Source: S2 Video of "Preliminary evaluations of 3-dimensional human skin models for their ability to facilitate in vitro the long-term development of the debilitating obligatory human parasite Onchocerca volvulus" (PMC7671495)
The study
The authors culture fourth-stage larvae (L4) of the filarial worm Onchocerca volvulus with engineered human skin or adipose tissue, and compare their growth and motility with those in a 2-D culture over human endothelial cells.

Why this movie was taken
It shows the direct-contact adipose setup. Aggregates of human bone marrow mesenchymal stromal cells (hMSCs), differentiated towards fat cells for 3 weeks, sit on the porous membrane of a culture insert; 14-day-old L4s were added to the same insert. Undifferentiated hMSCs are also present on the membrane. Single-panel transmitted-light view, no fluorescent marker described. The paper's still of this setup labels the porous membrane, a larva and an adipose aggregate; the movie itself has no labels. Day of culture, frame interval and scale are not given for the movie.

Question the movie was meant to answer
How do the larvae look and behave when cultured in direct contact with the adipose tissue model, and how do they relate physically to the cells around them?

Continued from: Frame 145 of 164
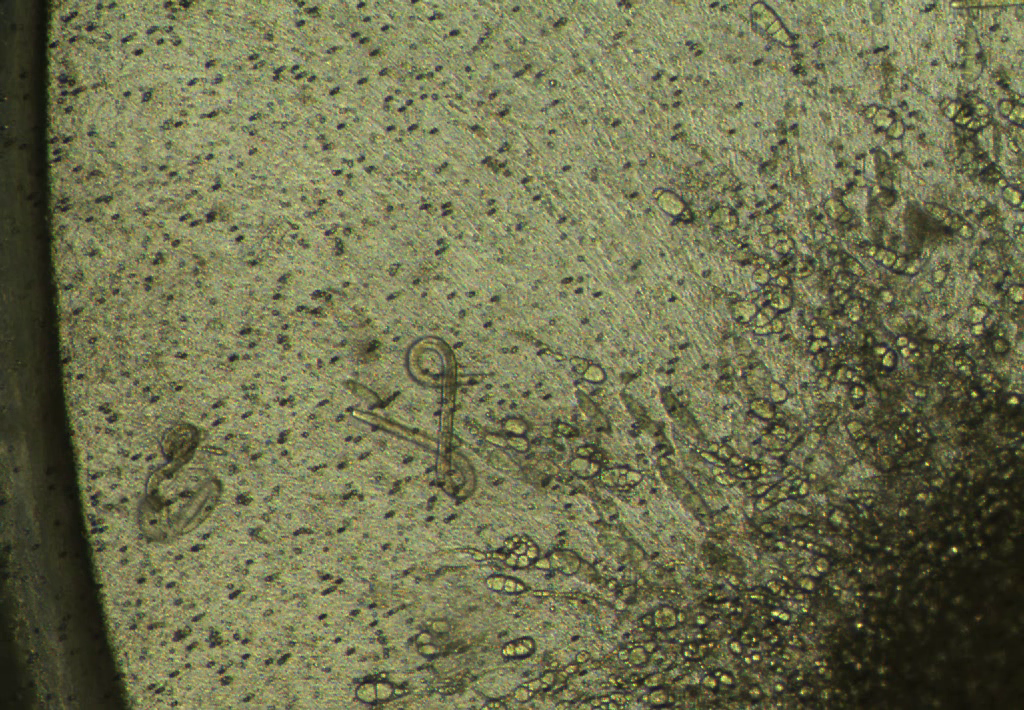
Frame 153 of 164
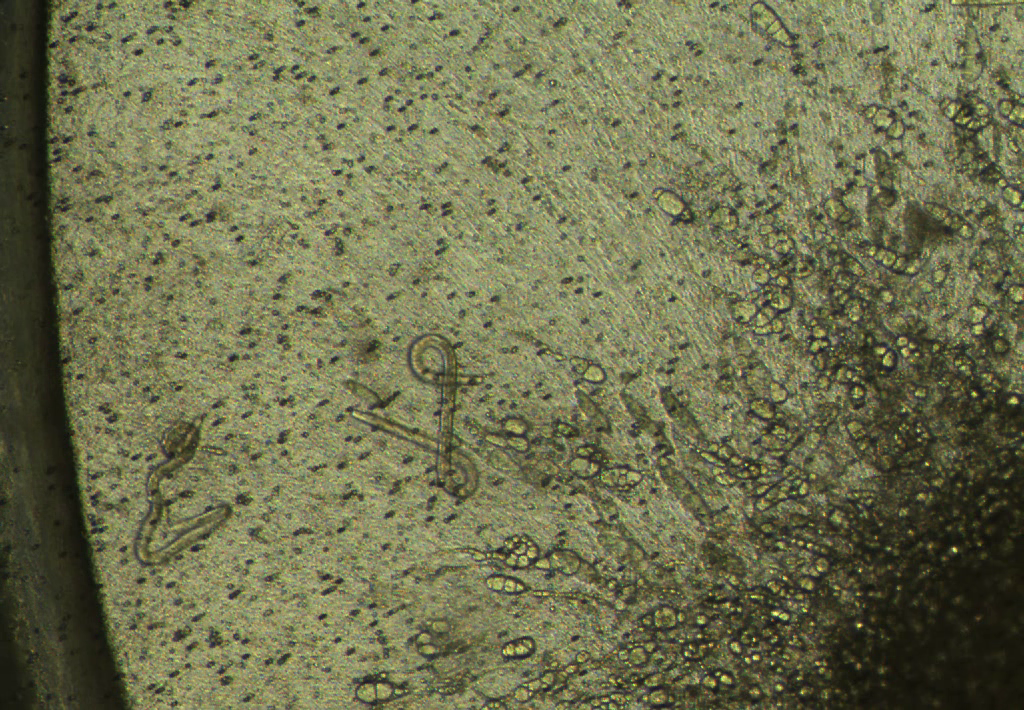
The larva near the insert wall lowers its raised segment back towards the membrane and stretches it out, ending the out-of-plane bend. The blurred U lengthens away from the compact loop, mostly early, while its outline keeps sharpening to the end. The body can now be followed from the loop, down a wavy limb, round a sharp turn near the wall and out to a narrow hairpin on the adipose side. The missing slender limb was therefore probably carried into this bend. Muscle has probably relaxed along the raised part, letting internal pressure and the elastic cuticle help straighten it, while tight local bends remain at the two turns.

A thin point comes into focus at the top of the compact loop, where the blurred end had been turning. It is therefore probably this animal's other body end, settling back towards the membrane after swinging round the loop, and a second animal is not needed to explain the knot.

The larva beside the lipid-filled cells only opens its ring slightly and brings its projecting end into better focus. The fat-like cells remain undisturbed, and neither larva travels.

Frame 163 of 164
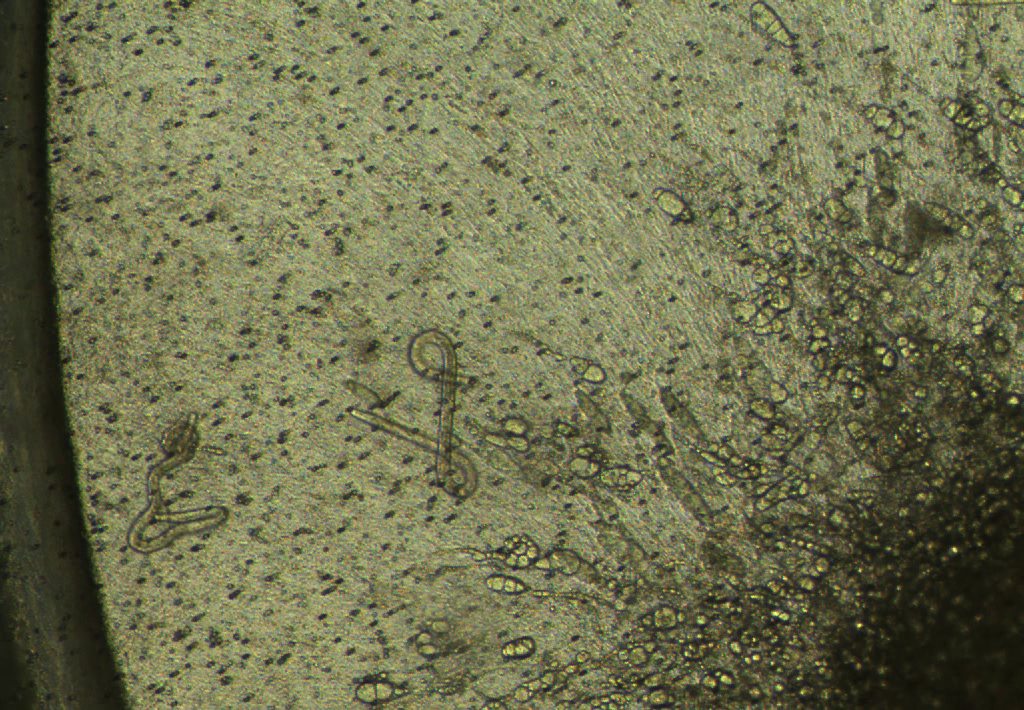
The larva near the insert wall settles from its large stretch into a flatter, more open posture. Early on, its two hairpin limbs separate and the turn near the wall shifts slightly closer to the wall. The returning limb sharpens and now reaches back to its own wavy limb, closing a triangular outline; this is probably the tapered end seen earlier. Later, the lower limb only develops a gentle wave. Body-wall muscle has probably passed from one strong bend to smaller local contractions. The thin end at the compact loop turns a little further and looks blunter, so it has probably tilted. With one end here and the other on the returning limb, a single larva accounts for the whole tangle.

The larva beside the lipid-filled cells opens its ring slightly, and its projecting end shortens from view late, probably by tilting, while its other limb stays still.

The fat-like cells remain undisturbed. Over the movie, both larvae bend through wide angles near the adipose cells without lasting attachment, invasion or net travel. On a scale used in another *O. volvulus* culture study, whole-body movement on one spot ranks below vigorous movement with migration (PMC7899360). This shows viability and motility, but cannot show whether the cells support growth.

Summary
This insert pairs a human fat-like tissue with *O. volvulus* L4s that keep their own neuromuscular activity. Frame interval is unknown, so times are frame numbers; about half the frames are repeats, so some swings may look more abrupt than they were. The larva beside the lipid-filled cells turns its long end through roughly half a circle in one direction: it crosses the outermost of those cells around frames 30–38, lies across its own other end by 47, crosses its coil by 61, and points away from the fat by 106. Next to its short end, a ring tightens (106–123), then relaxes into an open hook (138–163). The larva near the insert wall starts more quietly, bends out of the membrane plane around 138, swings across itself by 145, and stretches out flat by 153–163.

These bends probably come from one-sided shortening of body-wall muscle against a pressurised body and elastic cuticle. The animals' movements are not correlated, so flow is an unlikely driver. Both remain over roughly the same spot. The lipid-filled cells stay in place throughout, and neither their shape nor their droplets visibly change.

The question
Partly answered. The movie clearly shows smooth, intact-looking larvae that are alive and flexible in this setup (compare frames 1, 47, 91, 138 and 163). They lie on the open membrane at the edge of the aggregate. One reaches or overlaps a lipid-filled cell around frame 30 and sweeps past it by 47 without visibly pulling it. Neither visibly attaches, burrows in or travels towards fat. The out-of-plane bends (131–145) suggest free medium around the wall larva.

Touch cannot be separated from overlap in depth, and larvae inside the opaque aggregate would be hidden. In the study's collagen-well movie, L4s with no adipose aggregate in view also bend, extend and tangle, so this flexing need not be a response to fat. Without a time course or a matched control, the movie cannot show growth or a benefit from adipose cells.

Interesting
1. The wall larva's compact knot stays over one spot while the rest of its body sweeps widely. It is probably one coiled end of the same animal: a blurred tip rises beside it near 131, turns round it and comes into focus by 150, while the tapered end lies on the opposite limb. I am fairly confident of this and that the knot stays, but not why; adhesion, debris or a resting posture could hold it. Focal stacks with a membrane-cell stain, followed by gentle flow, could distinguish these.

2. Both larvae bend strongly without travelling. They may lack traction on this surface, or may simply not be migrating. In mice, infective larvae of another filarial worm advanced through subcutaneous tissue by pushing on its denser parts, and larvae taken from lymph nodes coordinated better when pressed under a cover slip (PMC1177976), which fits a traction limit. The lack of travel is clear within this clip; the cause is a guess. Tracking larvae on the membrane and in soft collagen, with and without adipose cells, would test it.

3. Many fat-like cells hold several droplets, and isolated ones at the margin have thin processes. This could mean incomplete maturation or cells leaving the aggregate. The droplets are clear, though lipid identity is inferred; the interpretation is tentative. Lipid and perilipin staining with longer imaging would help, and labelled fatty acids could show whether larvae take up host lipid.

